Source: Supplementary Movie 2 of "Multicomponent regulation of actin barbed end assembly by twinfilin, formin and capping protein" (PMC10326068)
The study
The authors use purified proteins and microfluidics-assisted TIRF microscopy to test how formin, capping protein (CP) and twinfilin act together at the barbed ends of single actin filaments. There are no cells in this movie.

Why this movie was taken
It is the CP condition, without twinfilin, in a set comparing formin-anchored filaments in different solutions. Filaments were nucleated from mouse formin mDia1 fixed to the coverslip, using 1 µM rabbit muscle actin (15% Alexa-488 labelled) and 0.5 µM profilin, then extended with unlabelled actin and profilin. They were then exposed to a flow of 0.2 µM unlabelled actin, 0.7 µM profilin and 50 nM CP. Cyan shows the Alexa-488 labelled segment of each filament; the newer, unlabelled part next to the anchored formin, the formin and CP are not visible. Single panel, 72 frames; printed clock 00:00 to 05:55 (read as min:s, about 5 s per frame). Scale bar 5 µm.

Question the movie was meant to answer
How do formin-anchored actin filaments behave over time under flow when capping protein is present?

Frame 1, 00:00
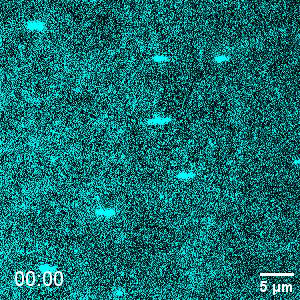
Each bright streak is the Alexa-488 labelled segment of a single actin filament, the oldest part, ending at the free pointed end. The barbed end is held upstream by an mDia1 formin fixed to the glass. Formin normally stays on the barbed end while profilin-actin adds there, so new subunits enter at the anchor and push the older filament downstream. The strong haze between filaments suggests that labelled monomer is still in solution. If so, labelled actin is still being added next to the anchor, and growth should lengthen the segment. Once the supply becomes unlabelled, the segment becomes a passive marker: its travel reports elongation, a halt reports a blocked or stuck filament, and its lasting disappearance probably reports release.

CP is the challenge. In other work CP joins formin on the same barbed end, forming a "decision complex" that stops growth and lasts minutes on average (PMC4660045, PMC4660058). If CP leaves, formin resumes elongation; if formin leaves, the capped filament loses its anchor and washes away. The movie asks how often and how quickly filaments take that second route without twinfilin.

About eight filaments are present, some only partly in view. Their clear segments, roughly 2–4 µm or around a thousand subunits, lie parallel, as expected for tethered filaments drawn out by flow. One frame cannot show whether any are growing.

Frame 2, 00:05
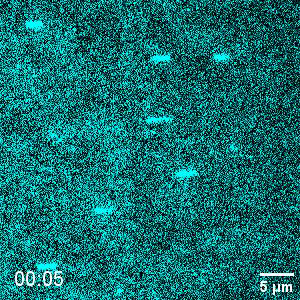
The seven clear filaments all keep their anchors through these five seconds, so their mDia1-held barbed ends have not yet let go. Each labelled segment is still present, about as long as before and still aligned with the flow. All of them shift together by about 0.2 µm, sideways and slightly toward their anchors. Insertion at formin could not push a filament backward, so this is movement of the field and not growth.

Elongation cannot be judged yet. With labelled actin apparently still in solution, growth should lengthen each segment at its formin end, and the average length, about 2.8–2.9 µm, has not clearly changed. Growing ends and blocked ends would therefore look the same here.

One segment, only partly in view at the downstream edge, is no longer visible. Its filament may have detached, but the segment could also have moved out of view, so I would not count it as a release.

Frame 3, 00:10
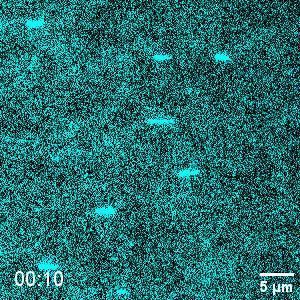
All seven clearly visible filaments are still held by their mDia1 anchors after ten seconds, and none shows clear elongation yet. Their labelled segments move downstream together by about 0.2 µm, but this only returns the upstream ends to where they were at 00:00. It is therefore the reversal of the shared shift seen at 00:05, not insertion of actin at formin.

Growth with labelled actin still in solution would show as a segment that lengthens while its anchored end stays put. The average length, about 2.9 µm, is not measurably greater than five seconds ago.

Sideways, the segments move by slightly different amounts, so part of that motion is probably independent thermal swinging of the tethered filaments. No clear segment has vanished. That says little about CP, which need not have reached these ends while labelled actin still fills the chamber.

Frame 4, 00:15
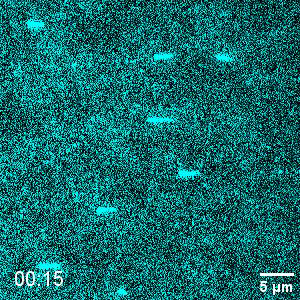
The mDia1-held barbed ends are probably elongating by adding labelled actin. The anchor-side ends of the labelled segments stay within about 0.1 µm of where they began, while the downstream pointed ends lie on average about 0.3–0.4 µm farther out than at 00:00. Segments that lengthen from a fixed upstream end are what insertion at formin should give while labelled monomer still surrounds them. The change is small, about 0.3 µm of added length in 15 seconds, and close to the uncertainty in locating a noisy segment end, so it remains provisional.

The longest segment, near the middle of the group, behaves like the others. Its anchor-side end stays in place, as it should at a formin that is still adding labelled subunits, so this is no sign of a CP stall.

All seven clear segments remain, so none of these filaments has let go of its formin.

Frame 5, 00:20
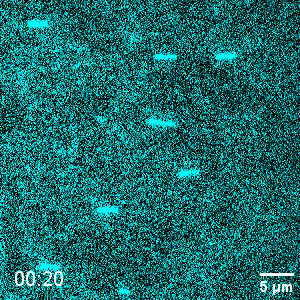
The formin-held ends are elongating, and this is now clearer. The anchor-side ends of the labelled segments remain where they were at 00:00, whereas the downstream pointed ends have moved out, so the average segment has grown from about 2.8 to 3.4 µm in 20 seconds, or roughly 11 subunits per second. With labelled actin still in solution, mDia1 inserts bright subunits right at the anchor. The segment then lengthens instead of sliding away, and its upstream end stays fixed because it marks the formin.

The longest segment and the one farthest downstream also change tilt, as expected for filaments tethered at one end and fluctuating in flow. Noise and brief excursions of the pointed ends from the TIRF field add uncertainty in any one interval, but the lengthening is shared by most filaments.

All seven clear filaments stay attached. Nothing here calls for CP, which probably has not arrived while labelled actin is still being incorporated.

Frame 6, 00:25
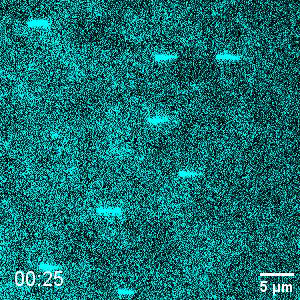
All the segments seen five seconds ago remain, so mDia1 still holds their barbed ends, and most go on lengthening. Their anchor-side ends stay within about 0.1 µm of their starting positions while the average segment reaches about 3.6 µm, up from 2.8 µm at the start. This is continued insertion of labelled actin at formin, with the free pointed end pushed outward.

The longest segment appears about 1 µm shorter because its outer part dims and swings sideways. Losing 1 µm would require roughly 70 subunits per second, far faster than known pointed-end depolymerization. Faint signal still reaches the expected end, so the pointed-end region has probably fluctuated away from the glass and its evanescent field and has not broken off.

Counting the short segment near the flow-parallel edge of the field, eight filaments are tethered in both frames.

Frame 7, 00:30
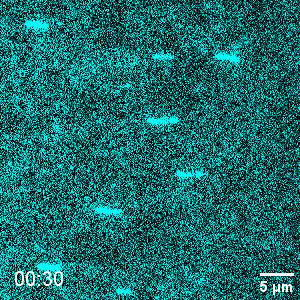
The eight formin-held filaments continue to lengthen with labelled actin: the average segment is now about 3.8 µm, some 1 µm longer than at 00:00, or roughly 12 subunits per second over these 30 seconds. All the anchor-side ends move back together by about 0.2 µm in this interval. A formin-held end should not lose that much actin in five seconds, and the shift is shared, so it is movement of the field like that at 00:05. The steady upstream ends and lengthening downstream ends agree with formin upstream and free pointed ends downstream.

The longest filament kept its labelled segment intact. Its faded outer part is bright again, which rules out breakage and supports a brief excursion from the evanescent field. The neighbouring filament now shows a dim gap within its segment, but both parts stay in line, so this is probably a brief undulation or noise and not a cut.

All eight filaments remain tethered, and nothing yet requires CP to have acted.

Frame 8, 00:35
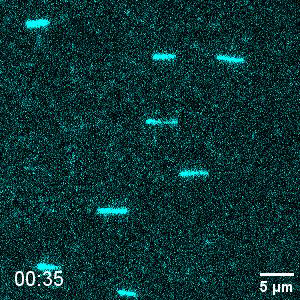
The supply of labelled actin ends here: the background falls to about half within one frame, so the labelled monomer has washed out and any actin that formin inserts from now on should be invisible. Growth should therefore show as a labelled segment moving away from its anchor at constant length.

All eight filaments remain held by mDia1. The upstream ends return on average about 0.2 µm downstream, which undoes the shared backward shift at 00:30. The filament with the former gap and the one beyond it move farther, by about 0.3–0.8 µm, and may be the first to show insertion, but one interval with this jitter cannot prove it. The lagging filaments are no evidence of CP pauses, because the solution has only just changed.

The neighbour's gap has filled in, which argues against a cut there. The longest filament now shows a similar dim stretch with its two parts in line, again probably a brief undulation out of the evanescent field.

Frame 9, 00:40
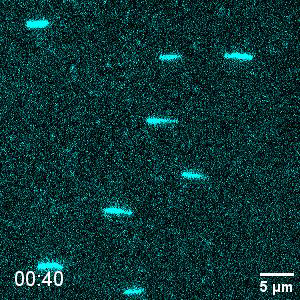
Some formin-held barbed ends are now clearly elongating with unlabelled actin while others are not. Four labelled segments, the farthest-downstream one, the one just upstream of it, the one two filaments beyond the longest, and the short one at the edge, each advance about 0.9–1.2 µm along the flow with little change in length. The longest and outlying filaments do not move, so field drift cannot explain this. Moving segments of constant length are what insertion at mDia1 should give once labelled monomer is gone.

The steps imply about 65–85 subunits per second. In other work mDia1 adds about 45 per second in 1 µM actin with 4 µM profilin (PMC4660058), or about 9 at 0.2 µM, so these filaments are probably still in the richer extension solution and not yet in the CP mixture. The non-moving ends therefore need another explanation, such as sticking to the glass or inactive formin.

The filament with the former gap advances about 0.4 µm at its upstream end while its dim downstream end seems to recede, so it is probably growing too. All eight remain tethered.

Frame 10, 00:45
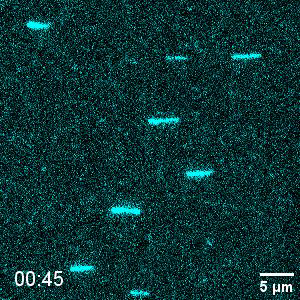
Several mDia1-held barbed ends keep elongating. The four segments that advanced at 00:40 each advance another 0.85–1.2 µm with little length change, while the longest and outlying filaments hardly move. This repetition favours processive insertion over straightening in flow. Roughly 65–85 subunits per second suits actin near or above 1 µM far better than 0.2 µM, so the CP-containing solution has probably not arrived. The filament with the former gap also advances, by about 0.65 µm at its upstream end, following its smaller upstream advance in the previous interval. It has been growing and need not have been paused by CP.

One segment, next to the short one, jumps about 4.8 µm downstream at nearly constant length and along the same line. That implies some 350 subunits per second, too fast for elongation. Probably the filament broke free of a nonspecific surface contact and flow pulled out slack that formin had built up while it was stuck. It may instead have let go and been caught again; its next position should help decide. All eight filaments are still present.

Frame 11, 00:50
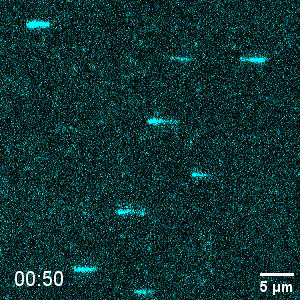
Most mDia1-held barbed ends keep elongating, while two remain arrested. For a third interval the four persistent movers advance, by about 0.6–1.3 µm with nearly constant length, some 45–95 subunits per second, so processive insertion at formin now looks secure. The rate is still far above that expected at 0.2 µM actin, which suggests that the CP mixture has not yet reached them. The filament with the former gap also advances about 0.8 µm at its upstream end, its third advance in a row. Its downstream end fades, probably as the pointed end leaves the evanescent field.

The longest and outlying filaments have not advanced since labelled actin washed out, although both lengthened before then. Their arrest therefore probably began without CP: the filaments may be stuck to the glass, or their formins may have become inactive. The longest segment's dimmed downstream half suggests that this part is still free to fluctuate.

The filament that jumped moves only about 0.4–0.5 µm more, so it is anchored again. This fits pulled-out slack followed by growth, but recapture remains possible. All eight remain.

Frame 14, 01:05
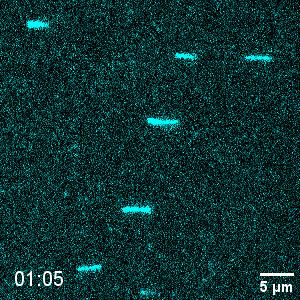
The first filament is lost: the one with the former gap, growing until 00:50, vanishes by 00:55 and stays absent through 01:05. Such persistence argues against a brief excursion from the evanescent field. It was not seen to arrest first, and in other work a CP–formin complex lasts minutes on average (PMC4660045, PMC4660058), so a full CP-driven release within five seconds would be unusual. Breakage or a detachment during the change of solution could look the same.

That change is visible in the survivors. Five of the seven keep elongating, but more slowly: their segments advance about 0.6–0.8 µm in 15 seconds, mostly in the first five, roughly 15–20 subunits per second overall against 45–95 before. This approaches the 9 or so expected at 0.2 µM actin, so the dilute mixture, and CP with it, probably arrived around 00:50–00:55. The previously jumped filament keeps pace, so it is still held by a working formin.

The longest and outlying filaments remain arrested, as they were before the solution changed, so CP probably did not start those arrests.

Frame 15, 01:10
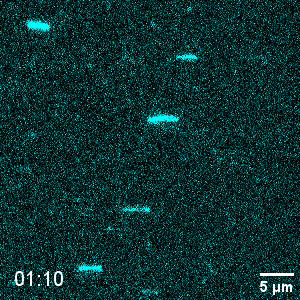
The filament farthest downstream, a persistent grower that was plain at 01:05, has lost its distinct segment, but this is weak evidence for release. A faint haze remains near its old position, and labelled segments in this field often dim for a frame or two as the filament swings away from the glass. The segment has more probably lifted out of the evanescent field; only continued absence would support loss of its mDia1 anchor. No arrest preceded the change, whereas other work finds that CP and formin share an end for minutes on average before one leaves (PMC4660045), which also argues against a sudden CP-driven release.

Six other filaments remain tethered. Those that had been growing shift by only about 0.05–0.25 µm, compatible with roughly 10 subunits per second but too little to separate growth from a brief pause.

The longest and outlying filaments still do not advance. The longest swings about 0.4 µm at its downstream end while its upstream end stays put, so its pointed-end region is free and the block lies nearer the anchor.

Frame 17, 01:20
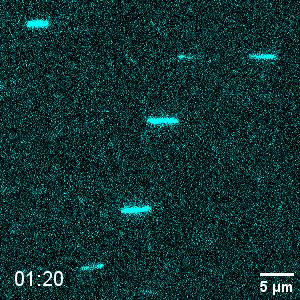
The filament farthest downstream is still held by its mDia1 anchor. Its labelled segment returns faintly at 01:15 and is clear again at 01:20, near where the haze had been, so it had probably swung out of the evanescent field. Seven filaments therefore remain tethered, and only the one lost by 00:55 looks like a true release.

Elongation is near the limit of detection. The filament that jumped earlier advances about 0.3–0.4 µm in ten seconds, roughly 10–14 subunits per second, as expected for insertion at formin in dilute profilin-actin. The other earlier growers show little clear net advance. CP may have joined mDia1 and paused some of them, but at about 10 subunits per second only 0.3 µm is expected, and dimming or brightening shifts their apparent ends by similar amounts.

The longest and outlying filaments stay arrested and tethered, so whatever blocks them has lasted without causing release.

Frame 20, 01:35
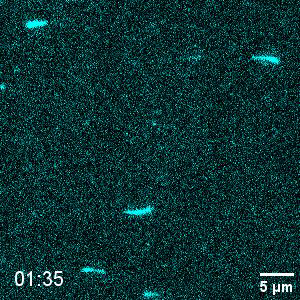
The longest filament has probably been released. It shows almost no net advance through 01:30, as it had since labelled actin washed out at 00:35, then its whole labelled segment is missing at 01:35, leaving only a faint speck. Arrest followed by loss is the order expected if CP joined mDia1, stopped growth and finally displaced the formin. But this arrest began while other filaments were growing at the rates of a richer actin solution, so CP probably did not start it. CP may have bound the already stalled end later, or a filament stuck to the glass may simply have come loose. One absent frame is not enough either, since the filament farthest downstream returned after fading.

That filament and the next surviving neighbour of the longest each advance about 0.4–0.5 µm, roughly 10–12 subunits per second. Their formins are therefore still inserting actin, and the lack of clear advance at 01:20 was brief or below detection. The previously jumped filament lags at about 0.1 µm, and the outlying one stays arrested.

A signal at the upstream edge may be another filament's labelled tip growing into view.

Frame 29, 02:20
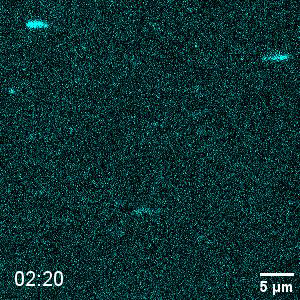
Formin-held ends are still elongating, but anchors are being lost. Over 45 seconds the farthest-downstream filament and the longest filament's former neighbour carry their labelled segments forward about 1.2–1.5 µm, roughly 10–12 subunits per second. The small labelled tip that entered at the upstream edge travels about the same distance. This agreement makes steady mDia1-driven insertion secure.

The longest filament stays absent, so its release is now well supported. The previously jumped filament, which had advanced little since 01:20, shrinks to a short remnant at 01:40, then is missing from 01:45 onward, probably also released. The short filament was still advancing when it dimmed at 02:05, and it is missing at 02:10 and 02:20, a likely further loss. CP displacing formin could explain both, more easily for the one that lagged first, though breakage or spontaneous detachment could too.

The filament just upstream of the farthest one flickers throughout and is absent at 02:20, so it may merely have lifted out of the evanescent field. The outlying filament remains in the arrest that began before CP probably arrived.

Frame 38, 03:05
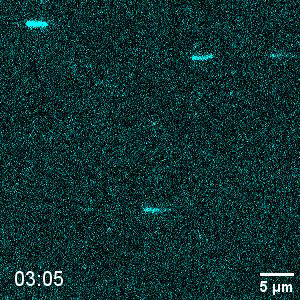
Formin-held ends now differ in what they are doing. The longest filament's former neighbour keeps growing steadily, its labelled segment advancing about 1.5 µm in 45 seconds, or 12 subunits per second, so its mDia1 is still inserting actin.

The filament just upstream of the farthest one is back at 02:30, confirming that it had only left the evanescent field. It then stalls: from 02:40 to 03:05 it advances no more than about 0.1 µm, whereas continued growth would give about 0.7 µm. CP may have joined mDia1 there without displacing it, but in the companion movie without CP one filament also stalls for nearly a minute, so surface sticking is as plausible. The farthest filament advances 1.1–1.2 µm by 02:50, then shows no clear progress, but its segment is dim.

The short filament stays absent, supporting release. The outlying filament remains arrested. The small tip near the upstream edge flickers but keeps moving downstream, about 0.5–0.7 µm by 02:55, so it is probably the short labelled end of another growing filament. It is not clearly visible at 03:05.

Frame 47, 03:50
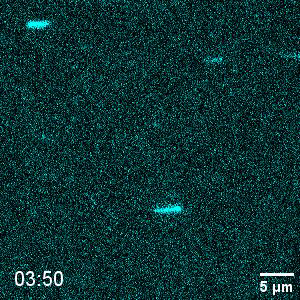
The filament just upstream of the farthest one is moving again after its stall of roughly 25 seconds. Despite dimming and brief absences, its labelled segment reappears progressively downstream, about 1.5–1.8 µm farther by 03:50, or some 12–15 subunits per second. CP leaving the barbed end while mDia1 stayed would let formin insert actin again. But this is faster than its usual 9–10 per second, and by about 03:45 it has recovered the distance lost in the stall. That favours a transient surface contact: formin kept adding actin, and flow then drew out the stored length. The movie cannot decide between them.

The longest filament's former neighbour grows without an obvious pause, advancing about 1.5 µm. The farthest filament's upstream end moves about 1.3–1.6 µm, so any halt at 03:05 was short. Its pointed end is now leaving the field, so its later disappearance would not prove release.

The small tip near the upstream edge does not return along its expected path, so that filament has probably been lost too. The outlying one still hardly advances. Its steady brightness need not mean sticking, because a filament that stopped before much unlabelled actin was added keeps its label close to the anchor and the glass.

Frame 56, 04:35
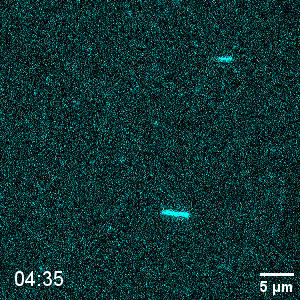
The outlying filament has probably been released after its long arrest. Its labelled segment stays bright and does not advance through 04:20, then is missing at 04:25, 04:30 and 04:35. Since it had not flickered before, loss is more likely than an excursion from the evanescent field. If a sticking point had simply let go while mDia1 kept inserting actin, the segment should have reappeared downstream as slack paid out; none is seen. The arrest itself began when labelled actin washed out, probably before CP arrived, so CP is unlikely to have caused it. CP may later have bound the stalled end and displaced formin, or a stuck filament already detached from formin may have come loose.

Two filaments clearly remain and still grow: the longest filament's former neighbour advances about 1.0 µm and the filament just upstream of the farthest one about 1.4 µm, roughly 8–12 subunits per second. The farthest segment, last seen faintly at 04:15 at the edge of the field, should still be partly in view at that rate, but its repeated flicker leaves release unproven.

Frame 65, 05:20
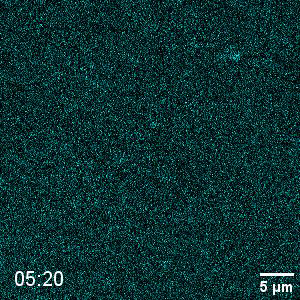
The longest filament's former neighbour, until now the steadiest grower, has probably come off mDia1. Its labelled segment advances about 0.7–0.9 µm at both ends between 04:35 and 05:00, roughly 10–13 subunits per second, so its formin was still inserting actin. The segment then dims along its length at 05:05 and is missing at 05:10 and 05:20. CP displacing formin could explain the loss, but no arrest longer than about ten seconds precedes it, whereas CP–formin complexes last minutes on average in other work (PMC4660045). Only a small minority should resolve so fast. Breakage, spontaneous detachment or an excursion from the evanescent field cannot yet be excluded, although this segment had rarely faded before.

The filament just upstream of the farthest one fades, is not visible at 05:00 and 05:05, then returns faintly about 1 µm downstream of its 04:35 position. This fits continued formin-driven growth at roughly 8–10 subunits per second, and it is now the only detectable tethered filament.

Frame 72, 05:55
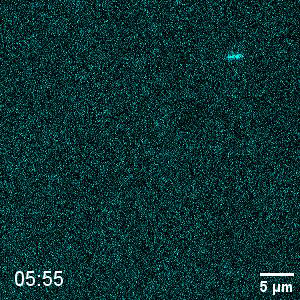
A single filament is still held by mDia1 as the movie ends, the one just upstream of the farthest. Its labelled segment flickers as it moves in and out of the evanescent field, but is clear again at 05:25 and 05:55. Between these, its upstream end advances about 0.9 µm and its downstream end only about 0.2 µm, with a brief backward shift at 05:45. Slow insertion at formin is therefore likely, but a CP pause within these 30 seconds cannot be excluded.

The longest filament's former neighbour never returns, which makes its release much more secure than at 05:20.

Of the initial eight filaments, six were probably released, half of the eight by about 02:10; the farthest one's fate is unproven. In the companion movie without CP, filaments grow at similar rates and those that stay in view are not clearly lost, so CP probably accounts for most of the losses here. The route is less clear. The two long arrests began before CP probably arrived, the one pause that reversed has a counterpart without CP, and others vanished while still growing. Without labelled CP, no single loss can be assigned to a CP–formin decision complex.

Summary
Each mDia1 holds a barbed end and inserts profilin-actin there, pushing the older labelled segment and free pointed end downstream. Solution changes divide the movie into three stages. From 00:00 to 00:30 the upstream ends stay fixed while the average segment lengthens from about 2.8 to 3.8 µm under a bright background, so formins were still adding labelled actin. The background halves at 00:35, and several segments then move at nearly constant length at 45–95 subunits per second until 00:50, closer to the 45 reported for 1 µM actin with profilin (PMC4660058) than to the 9 expected at 0.2 µM. Growth then slows to about 9–13 subunits per second, matching 0.2 µM. CP therefore probably arrived at 00:50–00:55. The arrest of the longest and outlying filaments begins before that and is better explained by surface sticking or inactive formin.

Six of eight filaments probably leave: by 00:55, 01:35, 01:45, 02:10, 04:25 and 05:10. The farthest one's fate is unclear. A ninth, whose short labelled tip enters upstream at about 01:25, grows and is probably lost after 03:00. One remains at 05:55 and grew about 8 µm after 00:50, despite a stall at 02:40–03:05.

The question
The movie answers this largely by comparison. With CP present, filaments keep elongating through formin for tens of seconds to minutes, and most then vanish one by one. Frames 00:50, 02:20 and 05:55 show both the losses and the continued displacement of survivors. In the companion movie without CP, growth is similar (about 9–17 subunits per second), and about ten filaments that stay in view persist to 05:45 or later. CP therefore probably causes most of the losses, but not a general slowing. The movie does not show how. Clear long arrest precedes loss only in the longest and outlying filaments, and it predates CP. The stall at 02:40–03:05 could be CP joining and leaving mDia1, but the filament later regains the lost distance, and one filament without CP also stalls for nearly a minute, so surface sticking is as likely. CP and formin are unseen, eight filaments give no reliable rate, and twinfilin's effect needs its own companion movie.

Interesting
1. The longest and outlying filaments stop when labelled actin washes out, before the probable arrival of CP, then disappear late. They may have stuck to the glass, or their formin may have become inactive. I am moderately sure CP did not start these arrests. A dye marking solution exchange and labelled CP would test this.

2. One filament jumps about 4.8 µm at 00:45, then keeps growing. Its total displacement by 00:50, about 5 µm, exceeds that of the other growers (about 2–4 µm). Stored slack could explain this only if its formin was unusually fast; growth rates vary nearly twofold between filaments without CP. Its formin may instead have slipped to a new attachment, or the filament may have been recaptured downstream. My confidence is low. Labelled formin, faster imaging and sparser anchors would distinguish these.

3. Some filaments vanish while still growing, such as those lost by 00:55, 02:10 and 05:10. In other work CP–formin complexes last two to three minutes on average (PMC4660045, PMC4660058), so most CP-driven releases should follow a visible arrest. Either some complexes resolve very fast, or these losses came another way, such as breakage or the solution change at 00:50–00:55. I am unsure which. Two-colour imaging of CP and formin at subsecond intervals, over a range of CP concentrations, would tell.

